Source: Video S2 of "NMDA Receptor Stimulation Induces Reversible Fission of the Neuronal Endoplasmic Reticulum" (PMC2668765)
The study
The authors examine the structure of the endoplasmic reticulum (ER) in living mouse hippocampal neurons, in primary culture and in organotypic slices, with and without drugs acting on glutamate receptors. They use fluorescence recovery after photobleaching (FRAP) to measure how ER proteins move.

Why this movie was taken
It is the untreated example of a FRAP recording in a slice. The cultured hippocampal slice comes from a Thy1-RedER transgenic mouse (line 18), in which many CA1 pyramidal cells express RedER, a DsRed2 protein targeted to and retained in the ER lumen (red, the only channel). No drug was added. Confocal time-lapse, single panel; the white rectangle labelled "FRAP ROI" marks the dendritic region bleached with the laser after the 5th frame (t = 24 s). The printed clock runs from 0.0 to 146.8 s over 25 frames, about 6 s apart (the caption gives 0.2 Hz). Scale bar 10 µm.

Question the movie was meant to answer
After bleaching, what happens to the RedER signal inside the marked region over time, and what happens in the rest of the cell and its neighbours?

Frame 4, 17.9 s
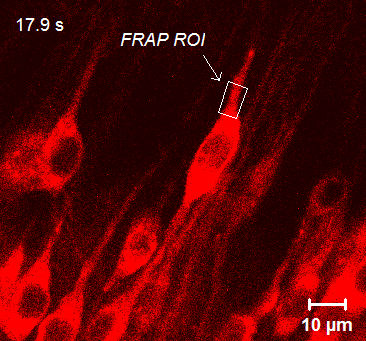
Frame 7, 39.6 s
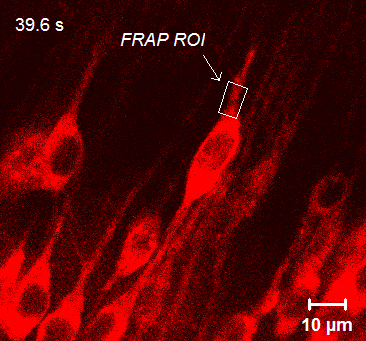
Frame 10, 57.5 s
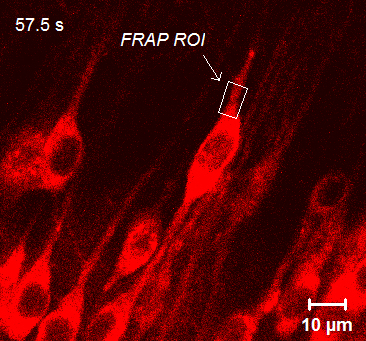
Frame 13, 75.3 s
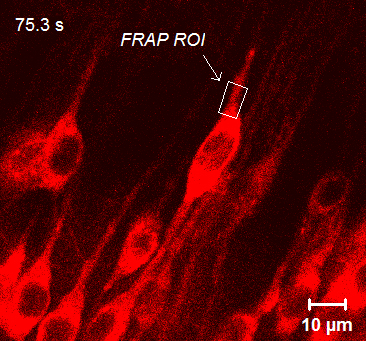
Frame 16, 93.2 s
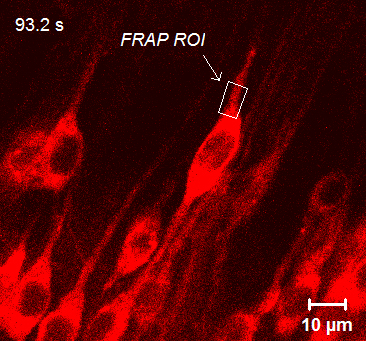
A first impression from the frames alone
The bleached dendritic ER refills first from the soma side. Seen and measured in the notes: from 33.6 to 39.6 s the third nearest the soma rises from about 41 to 67% of its own baseline and the middle from about 40 to 56%, while the distal third stays near 70%. Established: soluble luminal protein diffuses down its concentration gradient. Inference: the large somatic ER supplies most of the net RedER and the thin distal dendrite supplies little. Spontaneous recovery of the fluorophore should not favour one end over an equally dimmed middle. Saturation near the soma inflates how complete recovery looks at that end.

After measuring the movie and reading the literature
Bleached dendrite ER refills faster beside the soma
In one untreated neuron, a bleached stretch of endoplasmic reticulum at the base of a dendrite refilled faster on the cell-body side than in its middle, a modest difference once image saturation is corrected, and ordinary diffusion from a large store explains it.

What cannot be tested comes first: there is one bleached dendrite in one untreated movie, no unsaturated raw data, and no segment farther from the soma. The finding is 1 of 1 and the cause is inferred.

The first reader's numbers hold. From 33.6 to 39.6 s the third beside the soma rises from 43 to 69% of baseline and the middle from 39 to 57%, while the distal third stays at 70%. Drift is at most 0.3 px in those frames. Much of the proximal third is clipped before the bleach, and correcting this shrinks the effect. By frames 7-9 the proximal third has regained 47% of what it lost and the middle 36%, a difference of 0.11 [0.004, 0.18]. In frame 7 alone the difference does not exclude zero. Another binning puts the corrected proximal level at or below the middle until frame 8, although its rise is still larger. So 'faster beside the soma' stands modestly; 'more complete' does not.

The distal third is a poor comparison, because it was never bleached as deeply. ER outside the soma end of the box was dimmed as well. In Video S3 the dark zone stops short of the distal edge of the drawn box, so the rectangle is not an exact map of the bleach.

The distal dendrite may also give up protein. Its shoulder falls by 0.085 [0.03, 0.14] after the bleach, and only 6 of 383 overlapping unbleached patches fall as much. A diffusion model ranks both ends open (177) above distal shut (192) and soma shut (220), with D near 0.5 µm²/s and about one sixth of early influx from the distal side. Several results count against leaning on this: the open fit is poor over the whole movie, a local-recovery model fits equally well with many more parameters, and the outer dendrite goes on dimming late, more than the references. S3 shows no shoulder fall, but its bleach gap is twice as long, so it is a weak control.

The source paper reports rapid recovery as a whole-box result, excludes this neuron from analysis, and draws exchange at both ends. Figures 2, 3, 4 and S1-S3 do not resolve position. The nearest later work treats perinuclear ER as a reservoir in a diffusive network. The asymmetry is what ordinary diffusion predicts next to a large store; no new mechanism is needed, and interest is low.

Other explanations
1. An off-centre bleach contributes to the apparent order, about 60%. For: the distal third began at 0.70, and ER outside the soma end of the box was dimmed in frame 6. In Video S3 the dark zone ends several pixels short of the distal edge of the box. Against as full account: proximal and middle begin close (corrected 0.35 and 0.37) and then differ. A check puts the proximal start lower, which weakens this.
2. Uniform in-place recovery of DsRed as the main cause, about 8%. A local model matches the fit (cost 162.5 versus 164.0) but with 24 parameters against 5. It does not predict the distal fall, and S3 after a deeper bleach recovers little. Uniform recovery is excluded only marginally, since the share-of-deficit difference has a lower bound of 0.004.
3. Saturation inflates the proximal advantage: shown. As its sole cause, about 15%.
4. Supply from the soma only, no distal share, about 25%. The distal-shut fit is worse (192 versus 177), but the shoulder interval reaches -0.03 and references fall 0.01-0.03.
5. Movement or focus, about 5% for frames 6-9; more likely late.
6. Directed flow out of the soma, about 4%: not needed, not testable here.

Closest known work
Nearest: PMC2668765 (source, opened): same cell and recovery, averaged over the whole box; exchange at both ends is drawn, not measured.
PMC13317608 (passages opened): FRAP of a luminal protein in human iNeurons, strongly slowed when ER is fragmented; models use a perinuclear reservoir. Differs: 0.66 µm spot in peripheral ER, no side-resolved refilling in the passages read.
PMC10432226 (passages opened): ER membrane protein spread in COS7 depends on local connectivity; access is better near perinuclear ER. Differs in cell and protein type.
PMC7025499 (passages opened): review, luminal diffusion in axonal ER. PMC6362286 (term search): no match for FRAP.
Left as new: only a side-resolved look at one dendrite. I did not find it in 9 title-and-abstract searches, which cannot show that it is absent from print.

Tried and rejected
Drift in frames 5-9 (0.3 px or less). Saturation as sole cause: not fully rejected; the corrected difference only just excludes zero, and frame 7 alone does not. Dimming during imaging as the cause of the shoulder's fall: unlikely (1.6% of overlapping patches), not excluded. S3 as a clean negative control: weakened, because its bleach gap is 21 s (23.8 to 44.8 s) against 9.8 s in S2, so an early fall there could have been missed (its shoulder is already 0.82 at frame 6). A check blocked-end fits ran to their bounds; in a check the soma-shut fits give implausible D. Late frames were set aside for drift.

